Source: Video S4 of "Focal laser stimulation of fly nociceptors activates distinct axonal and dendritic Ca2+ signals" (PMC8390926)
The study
The authors use a focused 405-nm laser to make very small, local lesions in unanaesthetised Drosophila larvae (68–72 h after egg laying), held still in a PDMS device, and test how class IV dendritic arborization neurons, which sense noxious stimuli, respond depending on where the laser lands.

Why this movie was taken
It is the "contact" case, in which the laser (80% power, a pulse of 0.1–0.2 s) is aimed directly at a dendrite; a companion movie shows the laser aimed beside the dendrites. Class IV neurons express the calcium indicator GCaMP6f (green, brighter when calcium rises). Single panel, spinning disk confocal, acquired at about 8–10 frames per second. The printed clock runs from -12 s to 25 s; time 0 is presumably the laser pulse. The white dot is not explained in the paper; it probably marks the laser target. The broad green band at the left is not identified. Laser spot width is not stated for this movie. Scale bar 50 µm.

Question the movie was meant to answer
Does the calcium signal in the neuron change after a laser pulse aimed at a dendrite, and if so, where and when?

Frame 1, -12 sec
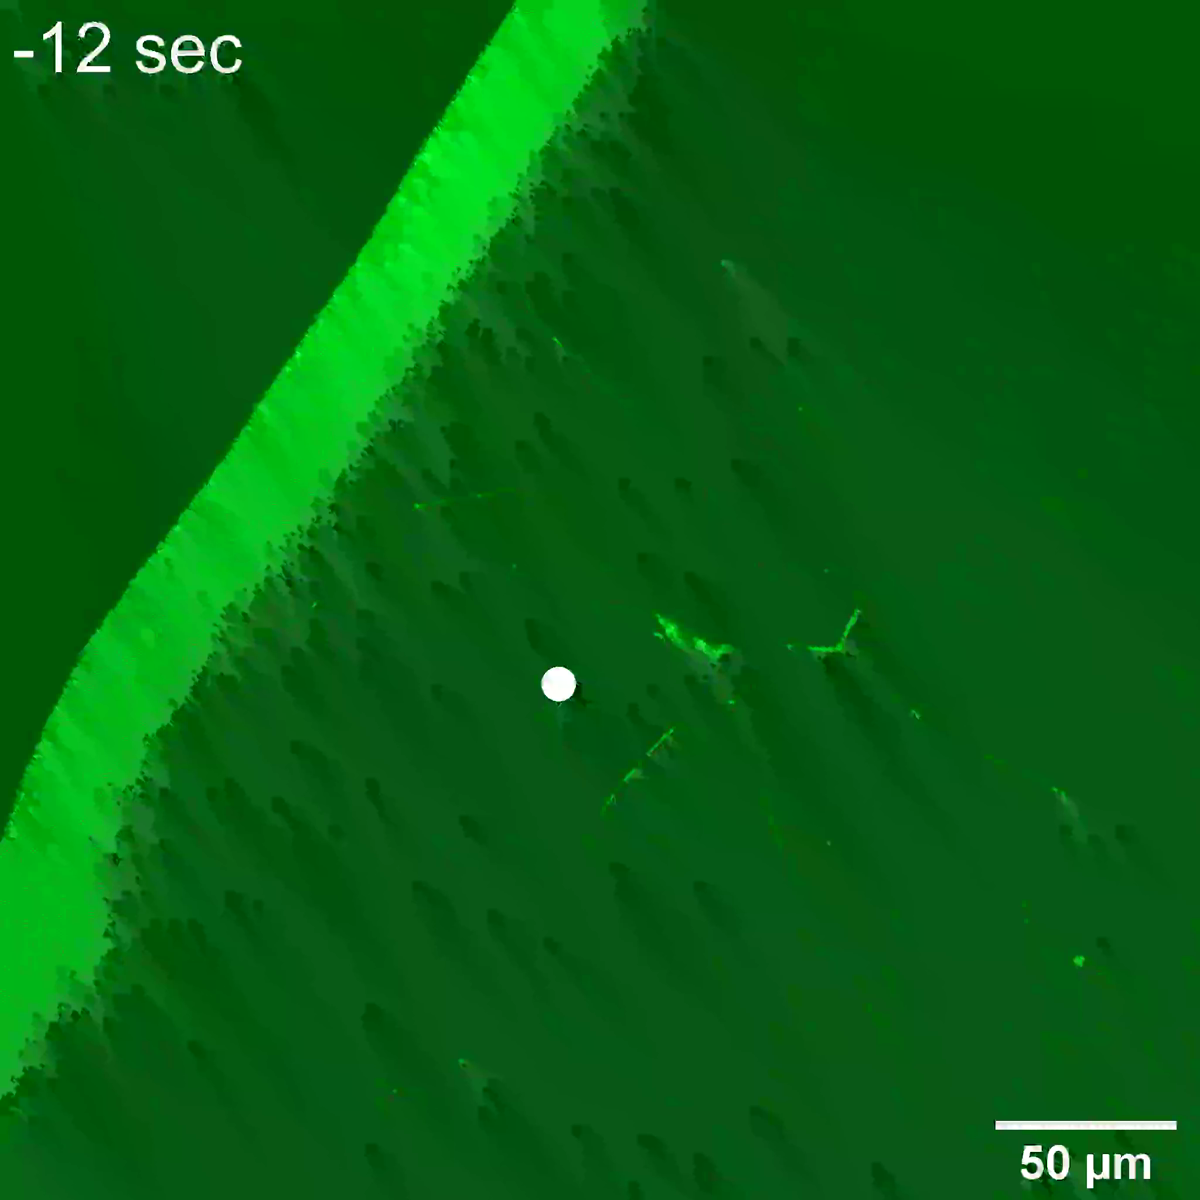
A class IV dendritic arborization neuron spreads its branched dendrites beneath the larval epidermis, where they act as its damage detectors. In other work, noxious heat, harsh touch and short-wavelength light open cation channels in these dendrites. The resulting depolarization can admit calcium through voltage-gated channels, and the axon carries spikes to the ventral nerve cord, where they can trigger escape behaviour. GCaMP6f reports calcium rather than voltage, so it follows this excitation indirectly. The coming 405-nm pulse asks whether a lesion on one dendrite stays a local calcium event or engages the rest of the arbor and the soma.

Twelve seconds before the presumed pulse, the neuron appears to be at rest, with low calcium: only short, broken stretches of neurite and a brighter elongated patch stand out from a dim body wall. That patch, roughly 40 µm from the probable target dot, may be the soma or a thick proximal branch. The dendrite to be hit cannot be traced at the dot, probably because resting GCaMP6f is dim and image processing has blurred faint branches, so the gaps do not mean the arbor is broken. The broad bright band is probably autofluorescent cuticle at the edge of the body, though its smooth sheet-like form does not prove this.

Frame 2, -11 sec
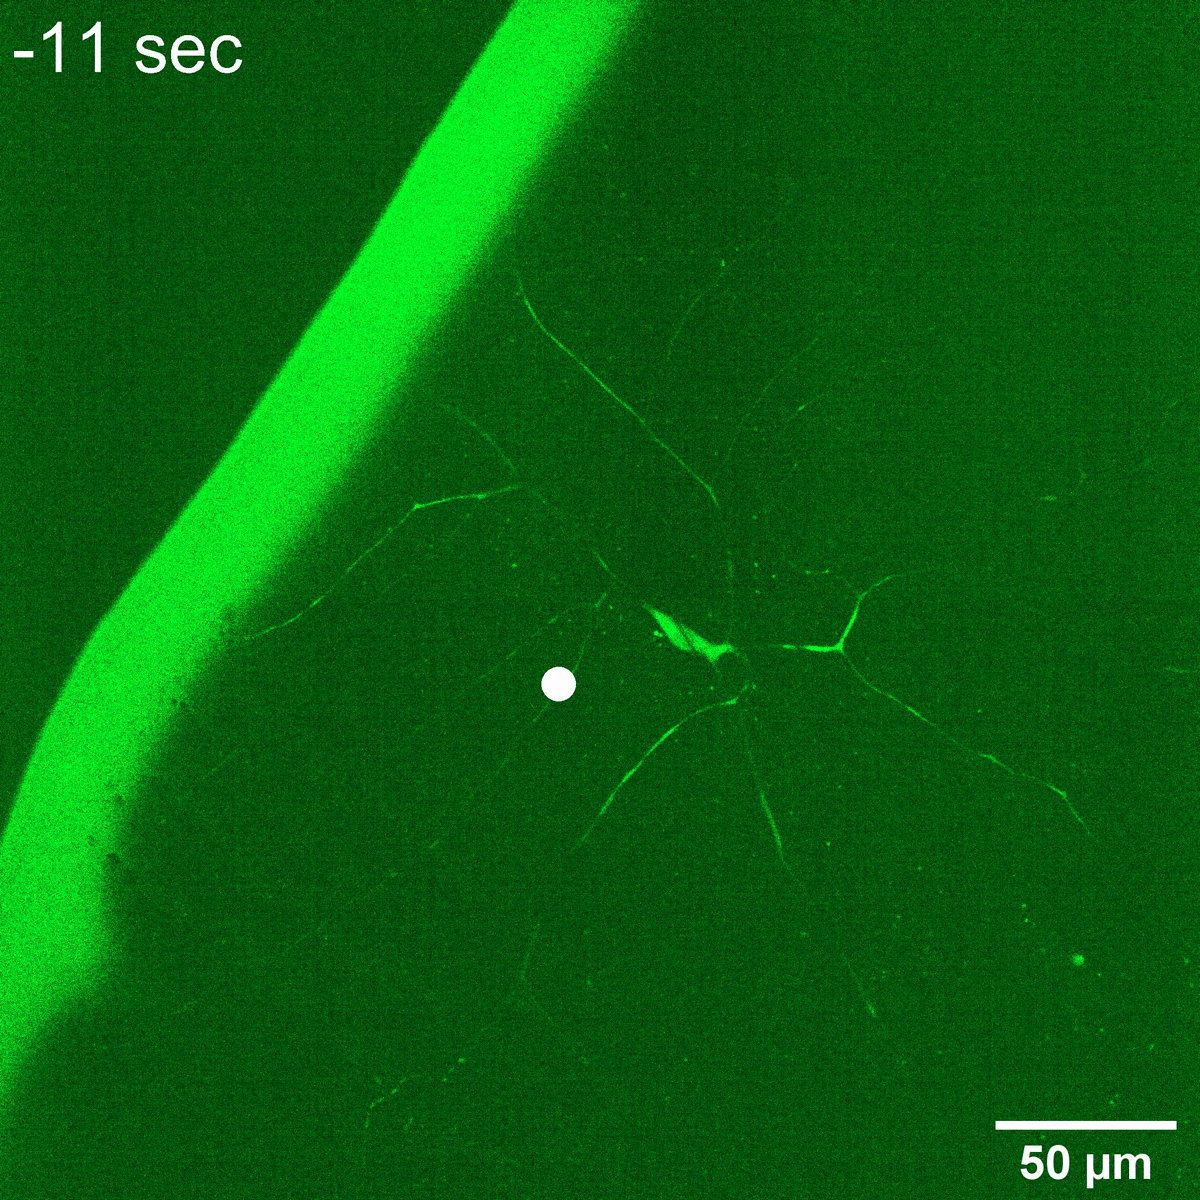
The neuron is still at rest, and its branching plan can now be read: several main processes radiate from the elongated patch and divide into thinner branches, some reaching the bright band. This makes the patch most likely the soma with the bases of its dendrites, rather than a single thick branch. One process differs from the rest: it leaves the base of the soma on the side away from the band, runs straight and shows no side branches, so it may be the axon. The sudden appearance of the arbor is recovered image detail after a heavily compressed first frame, not calcium entry.

The branch to be hit can now be followed: a faint, thin dendrite passes through or within about a micrometre of the dot, as expected for a contact shot. Thin branches contain little cytosol and so little GCaMP6f, which probably explains why this one is so dim beside the soma. The breaks along larger dendrites probably mark stretches outside the thin optical section. This frame is therefore a better baseline for judging whether calcium rises locally or throughout the cell.

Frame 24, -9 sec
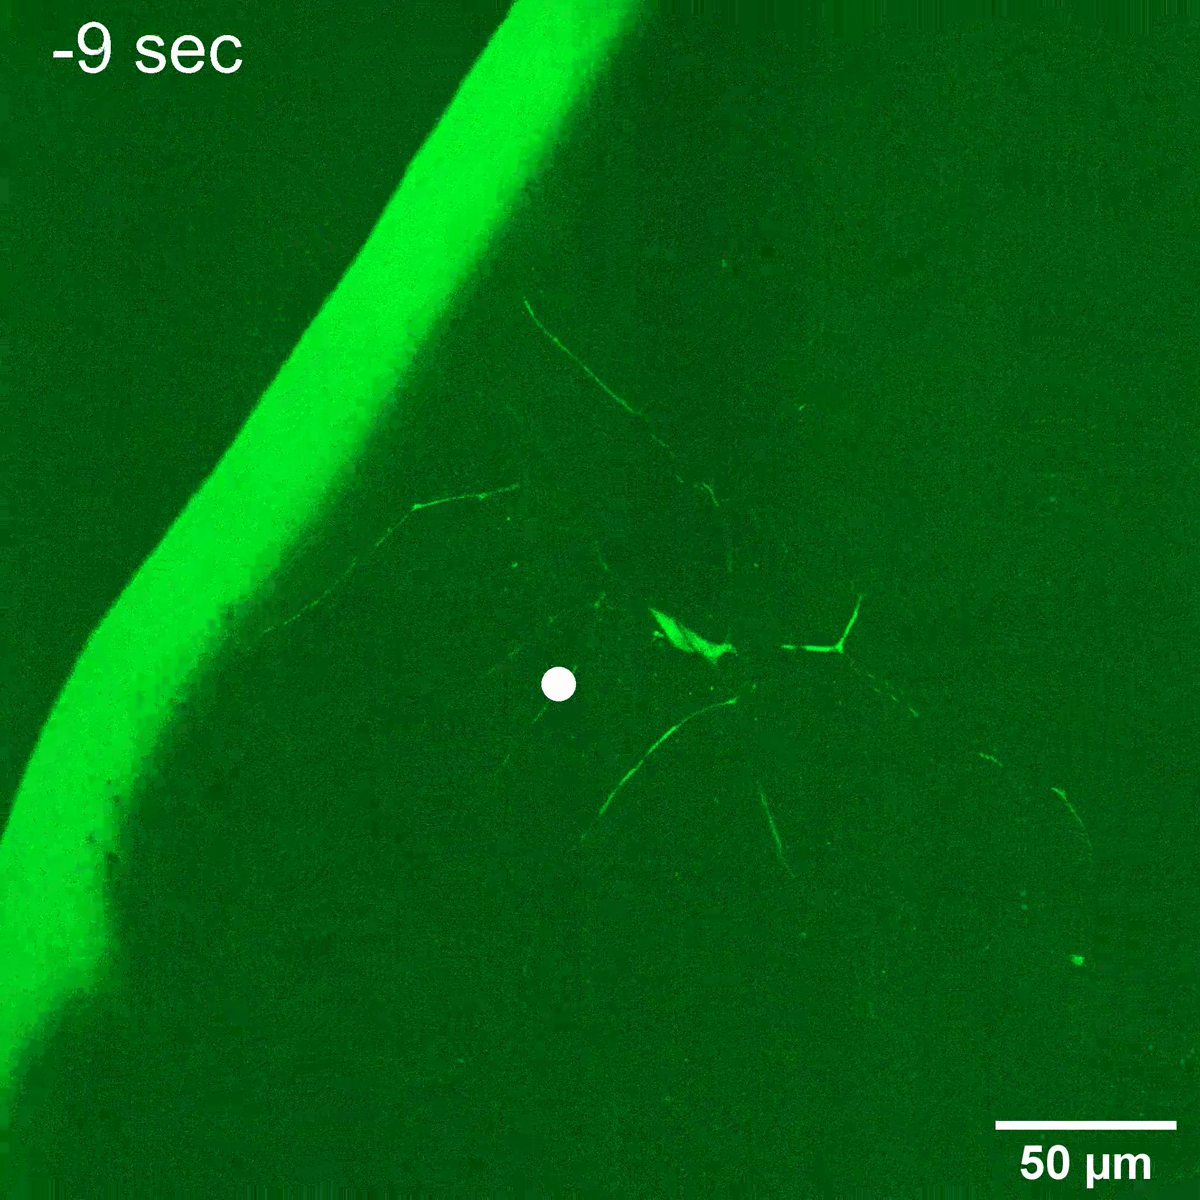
The neuron stays at rest: over these two seconds neither the soma nor any main dendrite brightens, so there is no visible calcium rise before the pulse. The faintest branches, including the one at the probable target, fade or break up, but this follows image smoothing that also removes the grain from the background, so it does not show calcium falling or dendrites retracting.

The quiet baseline matters because, in other work, class IV neurons respond to intense blue light as well as to ultraviolet and violet. The imaging light, probably blue for GCaMP6f, is not driving a visible calcium response here. Low-rate spiking could still be going on, since isolated spikes may admit too little calcium to see. The soma and branch points also hold their positions, so the body wall is not contracting noticeably, and a later brightening would be harder to blame on movement into focus.

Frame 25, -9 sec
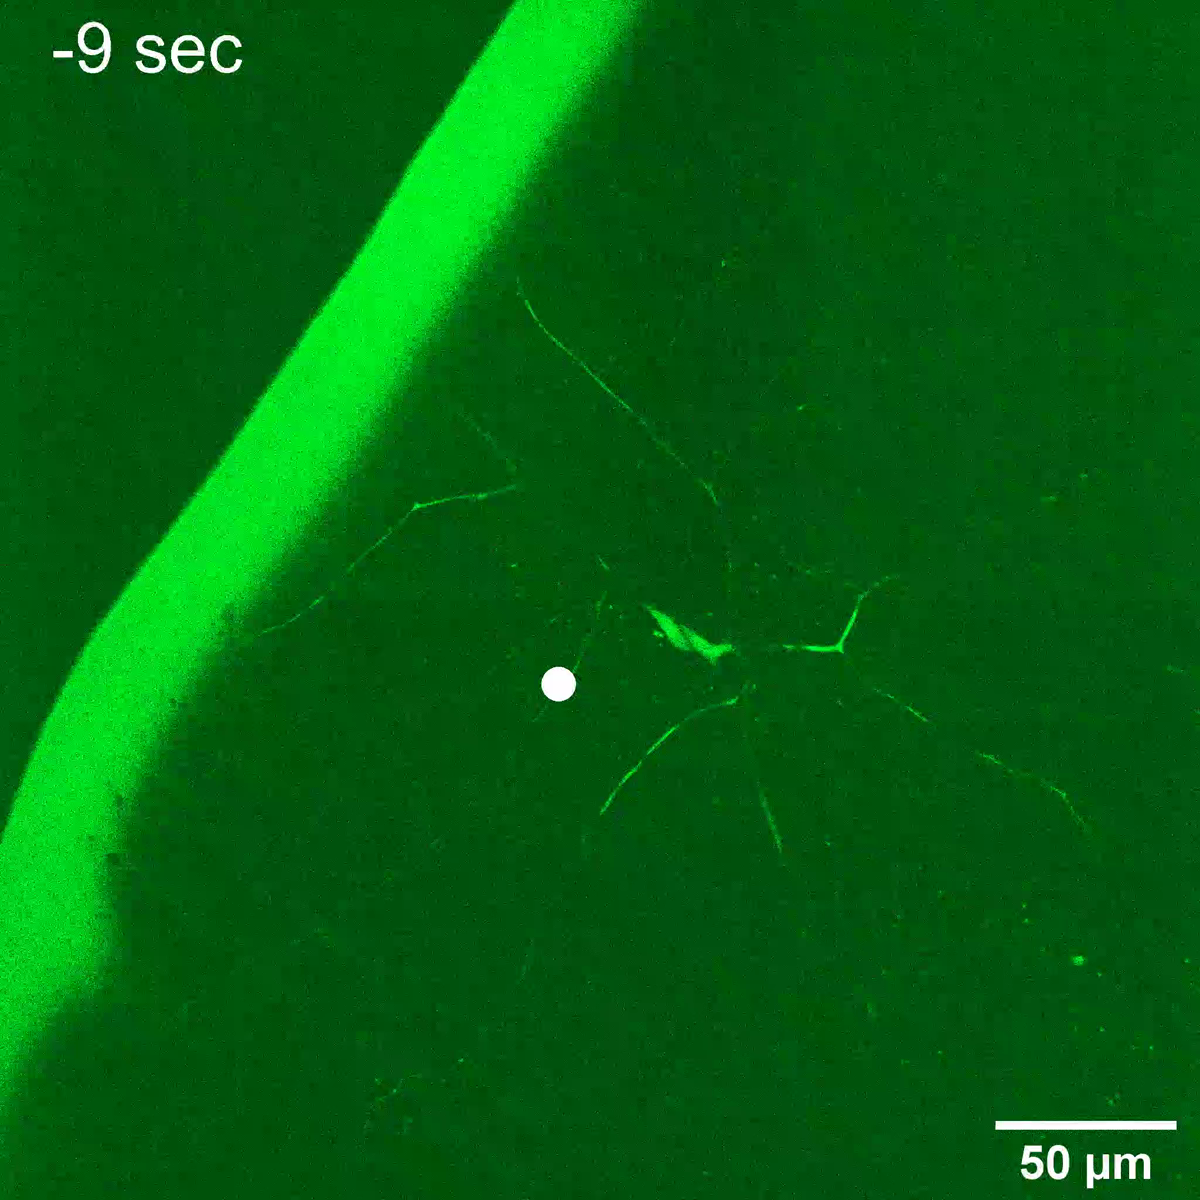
The neuron is still at rest, with no sign of calcium entering the soma or any main dendrite within this same clock second. Thin branches that had faded are traceable again, including the one leading into the probable target and several distal stretches. They return together with the background grain, while the soma and the thick dendrite bases stay equally bright, so this is recovered image detail rather than a calcium rise in the fine branches. It supports the earlier reading that those dendrites had neither retracted nor lost calcium.

The soma, branch points and body edge all hold their places, so the body wall is not contracting visibly. For the coming pulse, this means that flicker in the faintest dendrites is a poor guide to calcium. A convincing response would have to brighten the soma or thick branches, or persist along a thin one.

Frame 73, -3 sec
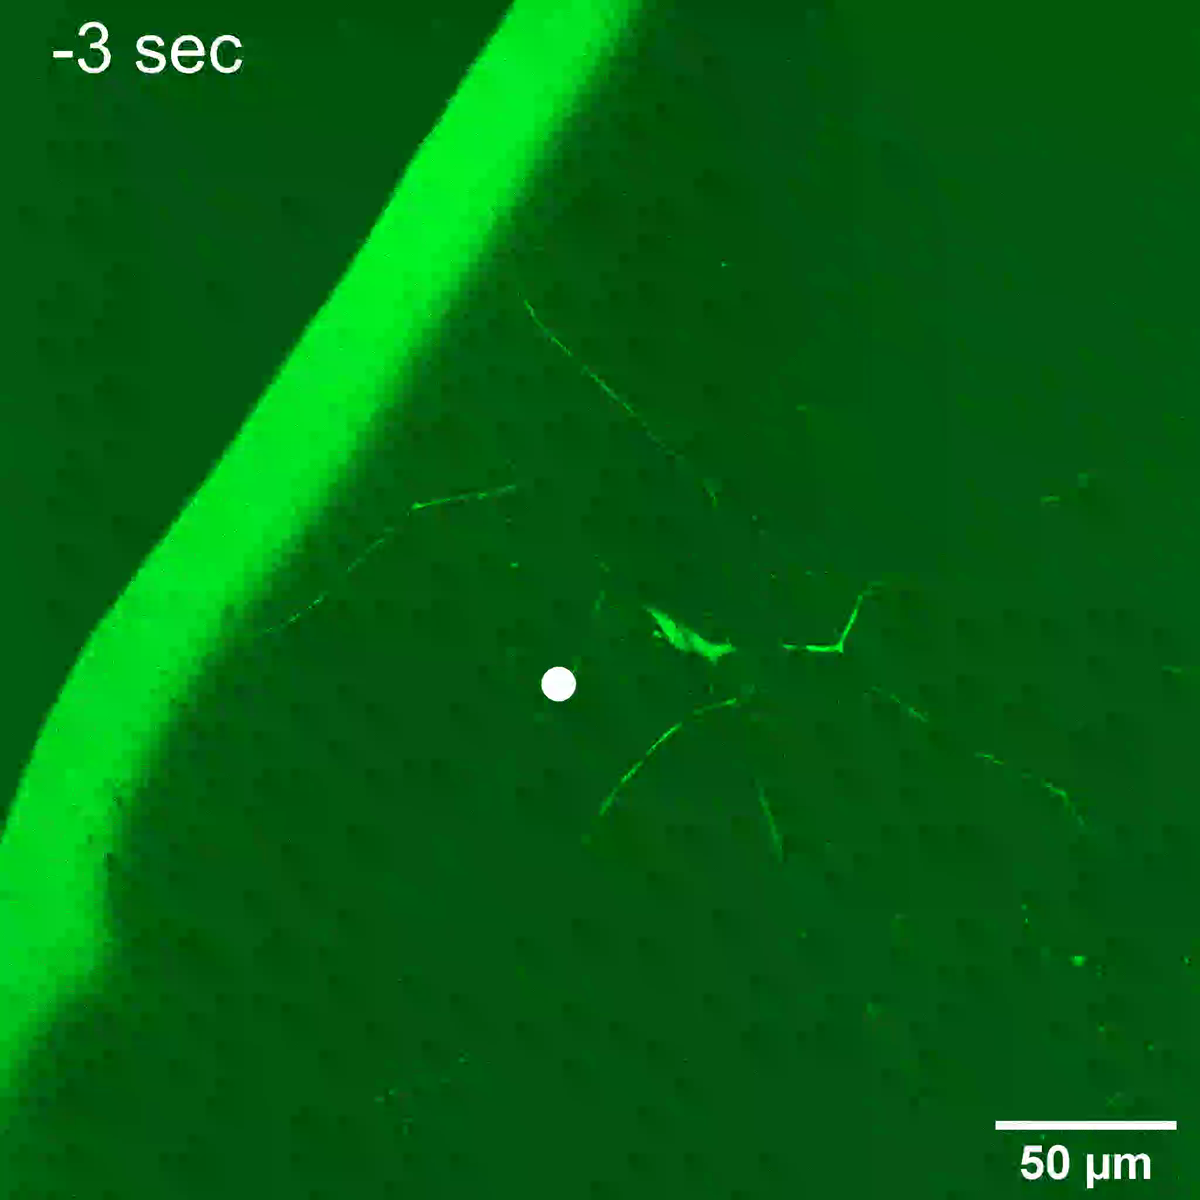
The class IV neuron stays at rest through these six seconds: the soma and the thick dendrite bases hold a steady brightness, and no lasting rise spreads along any main branch. Calcium extrusion and buffering are probably balancing whatever small influx the resting cell allows. In other work, these neurons fire at a low spontaneous rate. If this one is doing so, its scattered spikes are not building up enough calcium for GCaMP6f to show, although brief or very faint transients could be missed.

The thin branch beside the probable target has nearly vanished again, but the background has been smoothed too, so this says nothing about calcium loss or retraction. The soma and branch points also keep their positions, giving no sign of body-wall contraction. With about three seconds left before the presumed pulse, the cell has a stable baseline, and continued imaging has not visibly excited it.

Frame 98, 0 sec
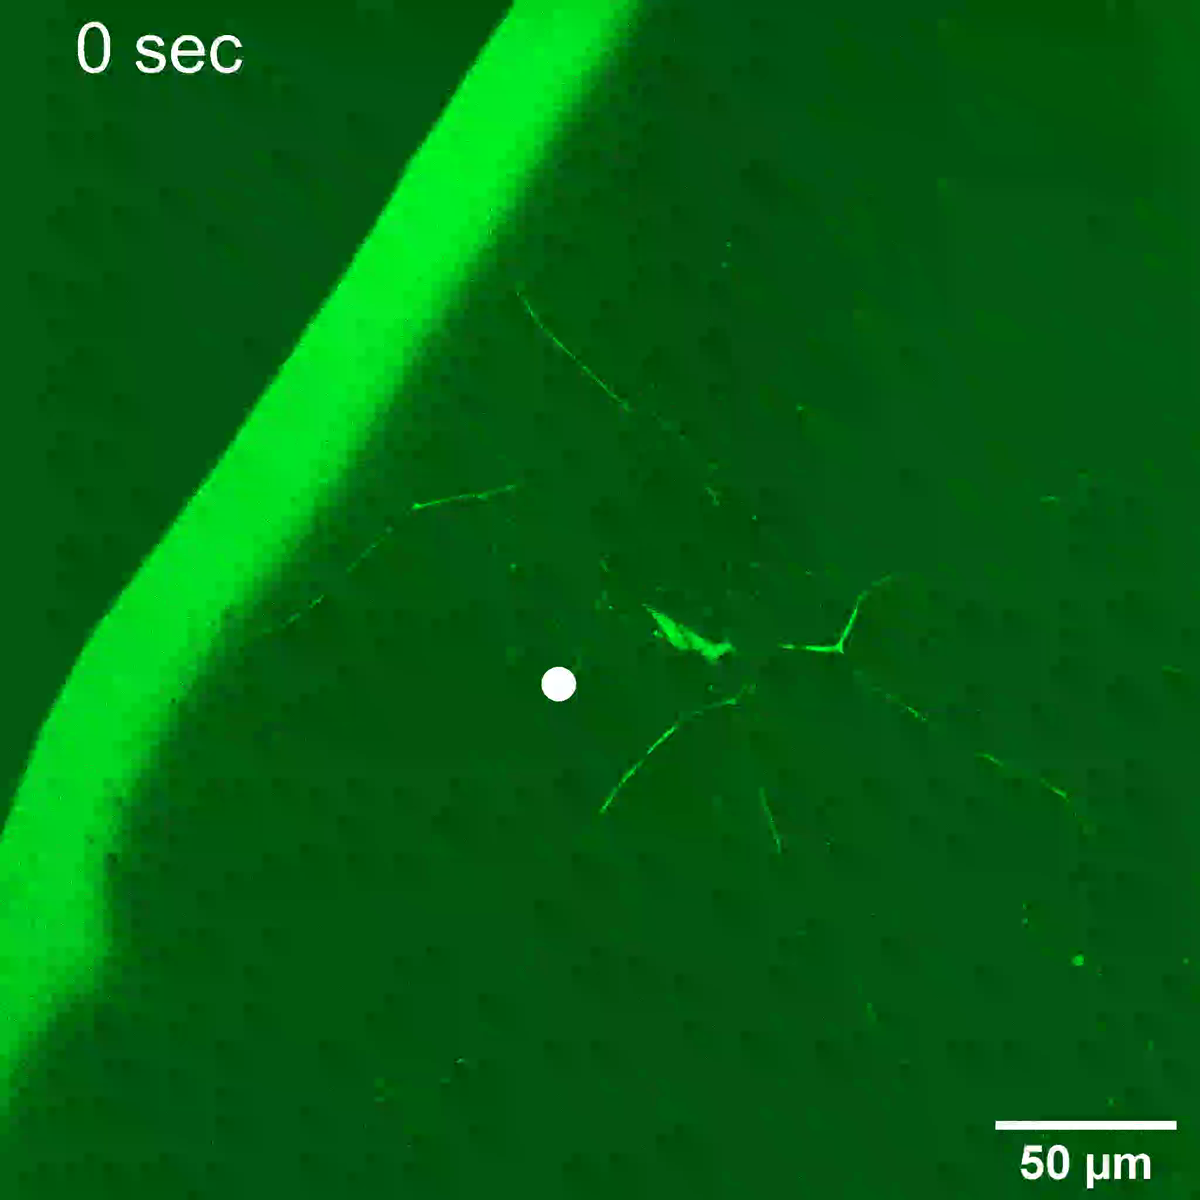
The class IV neuron still shows no calcium response as the clock reaches 0: the soma, the thick dendrite bases and the branch segments nearest the probable target keep their resting brightness. The small changes in the faintest distal branches are no greater than the earlier flicker.

The clock shows whole seconds and no laser flash is visible, so the pulse may not have landed yet. If it has, the arbor has not yet responded visibly. A torn membrane would probably admit calcium almost at once, and GCaMP6f can report a large rise within roughly a tenth of a second. Spread to the soma would then depend on enough depolarization to open voltage-gated calcium channels. The target mark could hide a very small local influx or lesion. The soma and branch points have not shifted, so no body-wall contraction is visible either.

